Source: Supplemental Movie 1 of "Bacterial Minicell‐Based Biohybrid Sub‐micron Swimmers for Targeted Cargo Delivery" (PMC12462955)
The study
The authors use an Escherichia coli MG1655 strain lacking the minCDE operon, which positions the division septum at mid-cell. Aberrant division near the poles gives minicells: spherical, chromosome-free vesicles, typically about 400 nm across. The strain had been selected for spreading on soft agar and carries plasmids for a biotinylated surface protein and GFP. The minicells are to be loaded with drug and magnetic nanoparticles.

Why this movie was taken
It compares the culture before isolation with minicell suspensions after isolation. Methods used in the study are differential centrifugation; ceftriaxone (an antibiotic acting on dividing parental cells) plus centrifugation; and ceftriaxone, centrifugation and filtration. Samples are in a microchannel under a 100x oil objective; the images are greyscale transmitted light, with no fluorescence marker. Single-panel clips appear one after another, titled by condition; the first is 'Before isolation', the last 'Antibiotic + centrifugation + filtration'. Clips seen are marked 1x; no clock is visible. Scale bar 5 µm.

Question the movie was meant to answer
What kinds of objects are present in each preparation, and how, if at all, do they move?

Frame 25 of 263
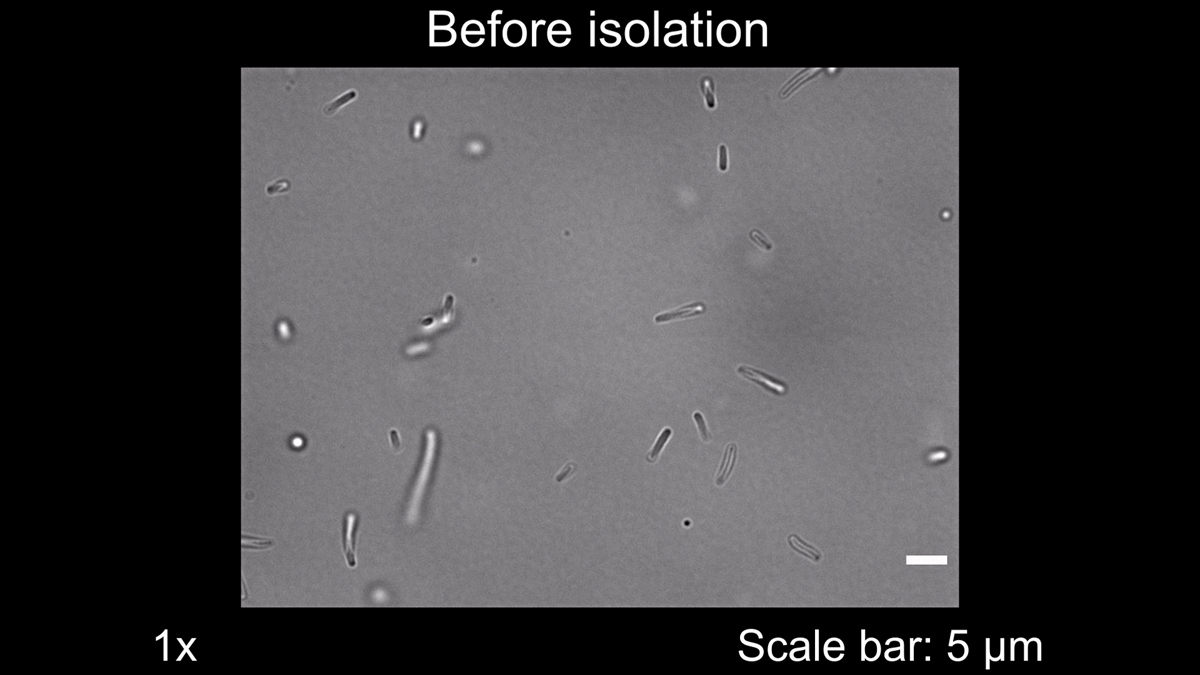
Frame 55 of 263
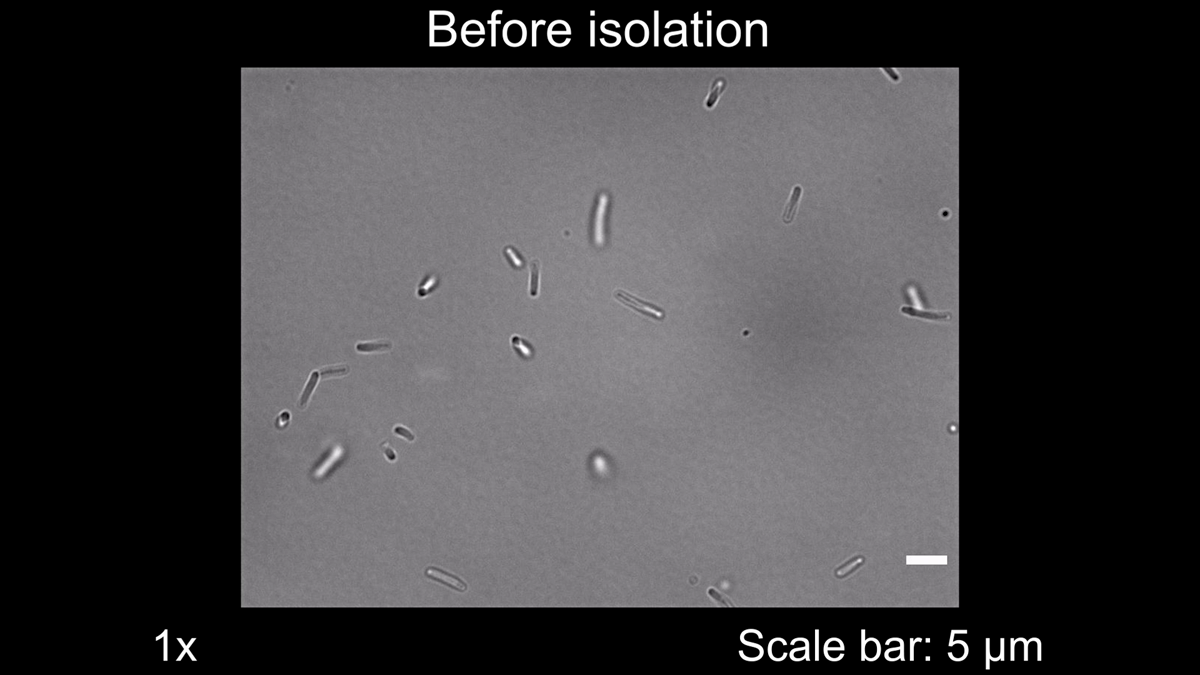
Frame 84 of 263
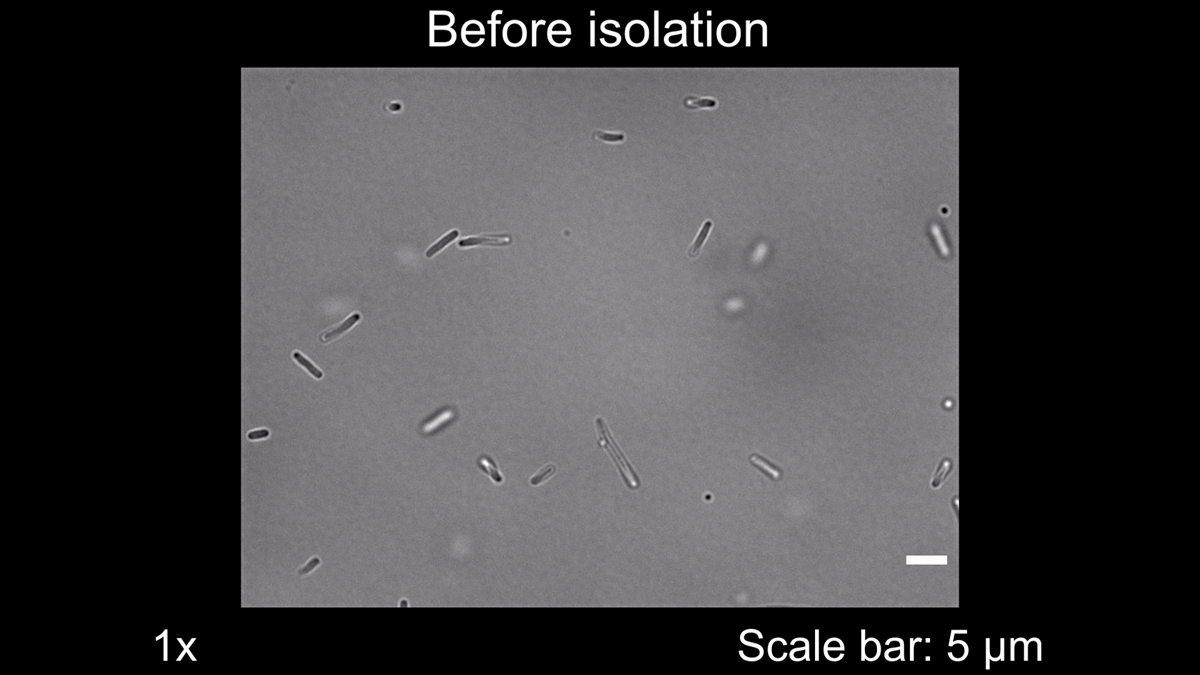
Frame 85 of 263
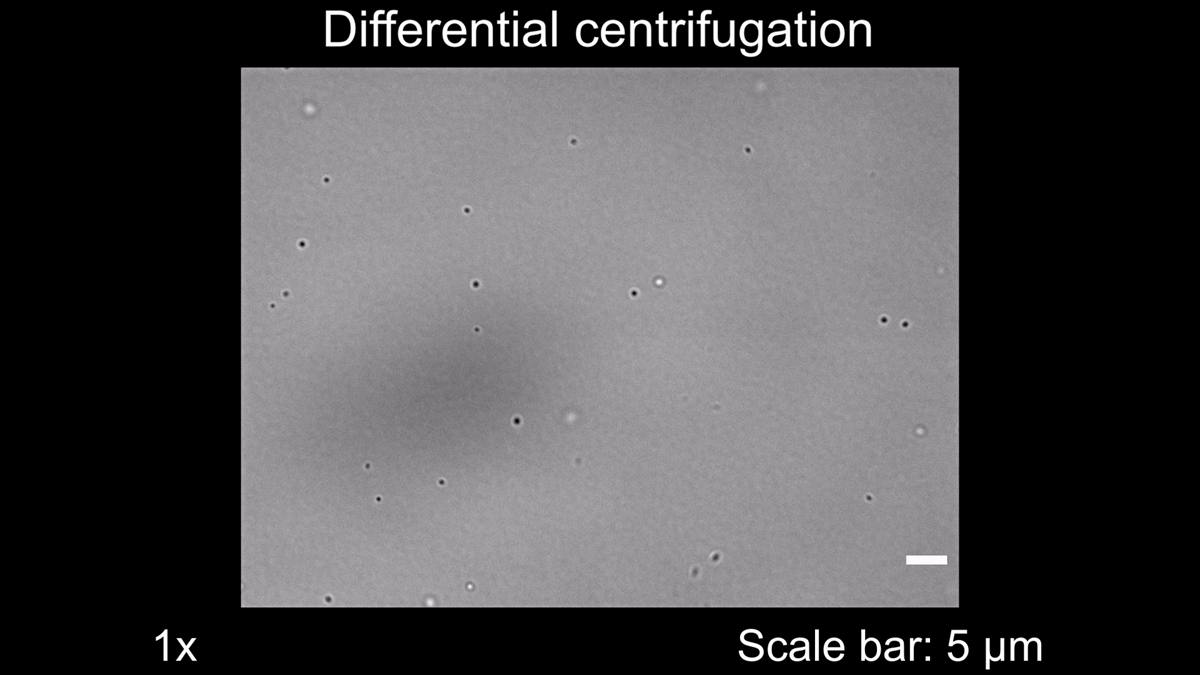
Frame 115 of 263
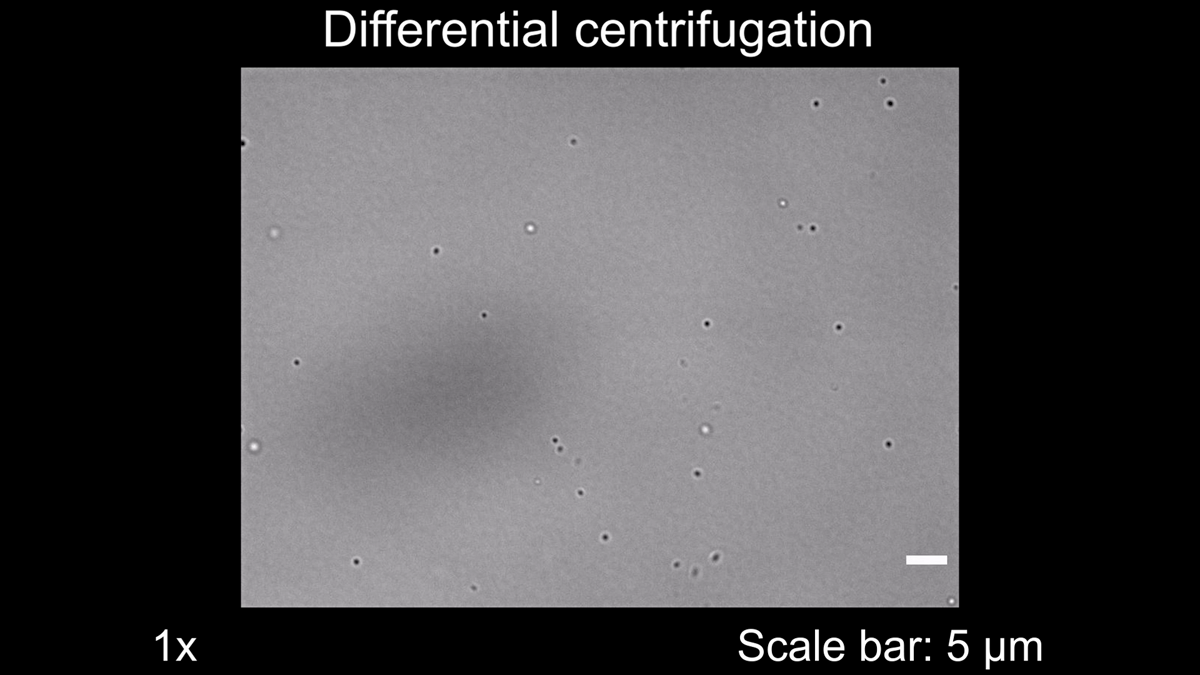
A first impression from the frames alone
Minicells may swim as fast as or faster than their parents. Seen: the longest rod run noted is about 30 µm in 30 frames, with others at 18–20 µm. Purified spheres cover 35–46 µm in 30 frames or fewer, and one filtered sphere averages roughly 1.6 µm per frame. All clips are marked 1x, but acquisition rates are not given. Inference: a small body has little drag, so even one inherited flagellum may drive it quickly. Choosing the longest tracks, different media or temperature, and unequal frame rates are real confounds.

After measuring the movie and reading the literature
Purified minicells keep pace with short parents
In one movie, purified minicells moved further per frame than the typical, often elongated, parent bacterium, but were not distinguishable from short parents, and the five minicells swimming beside their parents showed no speed advantage.

Do minicells outswim the cells that bud them off? The one comparison in which frame rate, medium and temperature are shared is the unpurified field, and it shows no advantage: 2 of 5 swimming spheres beat the rod median, while 28 of 39 rods beat the sphere median. Five spheres cannot prove equality or a deficit either (p=0.57).

The claim also needs equal frame rates. The movie does not state them. All four clips repeat a frame about every twelfth, suggesting a common rate near 11 per second if played at 12. The differential-centrifugation clip then gives 16.3 µm/s, near the published 16.0. That supports only that clip; non-swimming spheres were too few and varied to serve as a clock.

What is seen between clips is clear. Purified spheres have medians of 1.64, 1.42 and 1.44 µm per frame against 1.14 for rods; 68 of 84, 38 of 48 and 9 of 11 exceed the rod median, though for the filtered clip the rank test is not significant (p=0.096). Only 4 of 143 exceed the fastest rod. Shuffled frames yield almost no such tracks.

The rods are not one population. Speed falls with length (rank correlation -0.55, n=39), also away from image edges and in fixed-length track segments. The shortest third has a median of 1.82 and is not distinguishable from any purified preparation. The first reader's longest rod paths came largely from slower rods that stay in view.

My reading, at about 55%, is that purified minicells move about as fast as short parents, and that elongated siblings lower the parent average. Against it, mixed-field spheres are nominally slower than purified ones and than short rods (p=0.09-0.32). That is the pattern expected if the clips differed in conditions, the main rival. Drag and inherited flagella are untested: neither is visible.

The source paper plots purified minicell speeds (Figure 2e and S8a), and Figure S2 shows the isolation scheme; I found no parent speed. The comparison is already in print for a related strain: PMC12203475 plots speed against size through purification and states that minicells are about twice slower than wild type, and that min-deleted cultures are themselves slower than wild type. I could not view that plot. What remains is a weak single-clip estimate for this evolved strain. Many mixed-field spheres at a stated frame rate would settle it.

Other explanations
1. Unequal clip conditions (frame interval, medium, temperature, growth stage, time on the slide). For: mixed-field spheres nominally slower than purified; two nearly non-swimming spheres before isolation diffuse at 0.034-0.043 µm²/frame against mostly 0.03-0.13 for loosely moving ones later, so the clock is not fixed; antibiotic samples had extra incubation in fresh medium. Against: same repeat-frame pattern in all clips, and differential-centrifugation median 1.48 µm/frame x 11 = 16.3 µm/s against the paper's 16.0, which calibrates only that clip. About 0.25 as main cause.
2. True minicell advantage from small drag. For: 68 of 84, 38 of 48 and 9 of 11 purified spheres exceed the rod median. Against: 2 of 5 in the shared field; only 4 of 143 exceed the fastest rod. About 0.1.
3. Isolation selects well-flagellated minicells. Would explain faster purified than mixed spheres; flagella invisible. Paper's speeds fall through its methods, and PMC12203475 finds purification leaves speed unaffected. About 0.07.
4. Tracking artefact. Shuffles and overlays argue against; fragmentation and settings move the rod median 0.87-1.10. About 0.03.

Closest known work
PMC12203475 (opened): nearest. Same MG1655 min-deleted system; its Figure 1C plots single-cell swimming speed against size at three purification stages, including the mixed culture with minicells highlighted. It states that minicells are about twice slower than wild type, that min-deleted cells average slower than wild type, and that purification leaves minicell speed unaffected. I read caption and text, not the plot. Left as new: only the numbers for this soft-agar-evolved strain, from one clip per condition.
PMC11539103 (opened): cites earlier work that E. coli speed is constant over a wide range of lengths, thrust balancing drag. Fits minicells near parent speed; differs from the length-speed decline seen here.
PMC6877613 (opened): cephalexin-elongated 4 µm cells show normal motility, also unlike the decline seen here, though without min deletion.
PMC3917375 (opened): run/tumble behaviour depends weakly on flagellar number; no size comparison.

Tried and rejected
Brownian clock from non-swimming spheres: too few, some stuck, values scattered. Tracks of 15+ points only: drops the fast short rods. Shorter tracks to find more mixed-field spheres: one extra slow mover, 0.55 µm/frame over 5 frames, against the advantage. Tilt, edge and duration as causes of the length effect: it remained. S2 and S4 as parent controls: no parent clip seen. Searches on length and speed gave nothing closer.

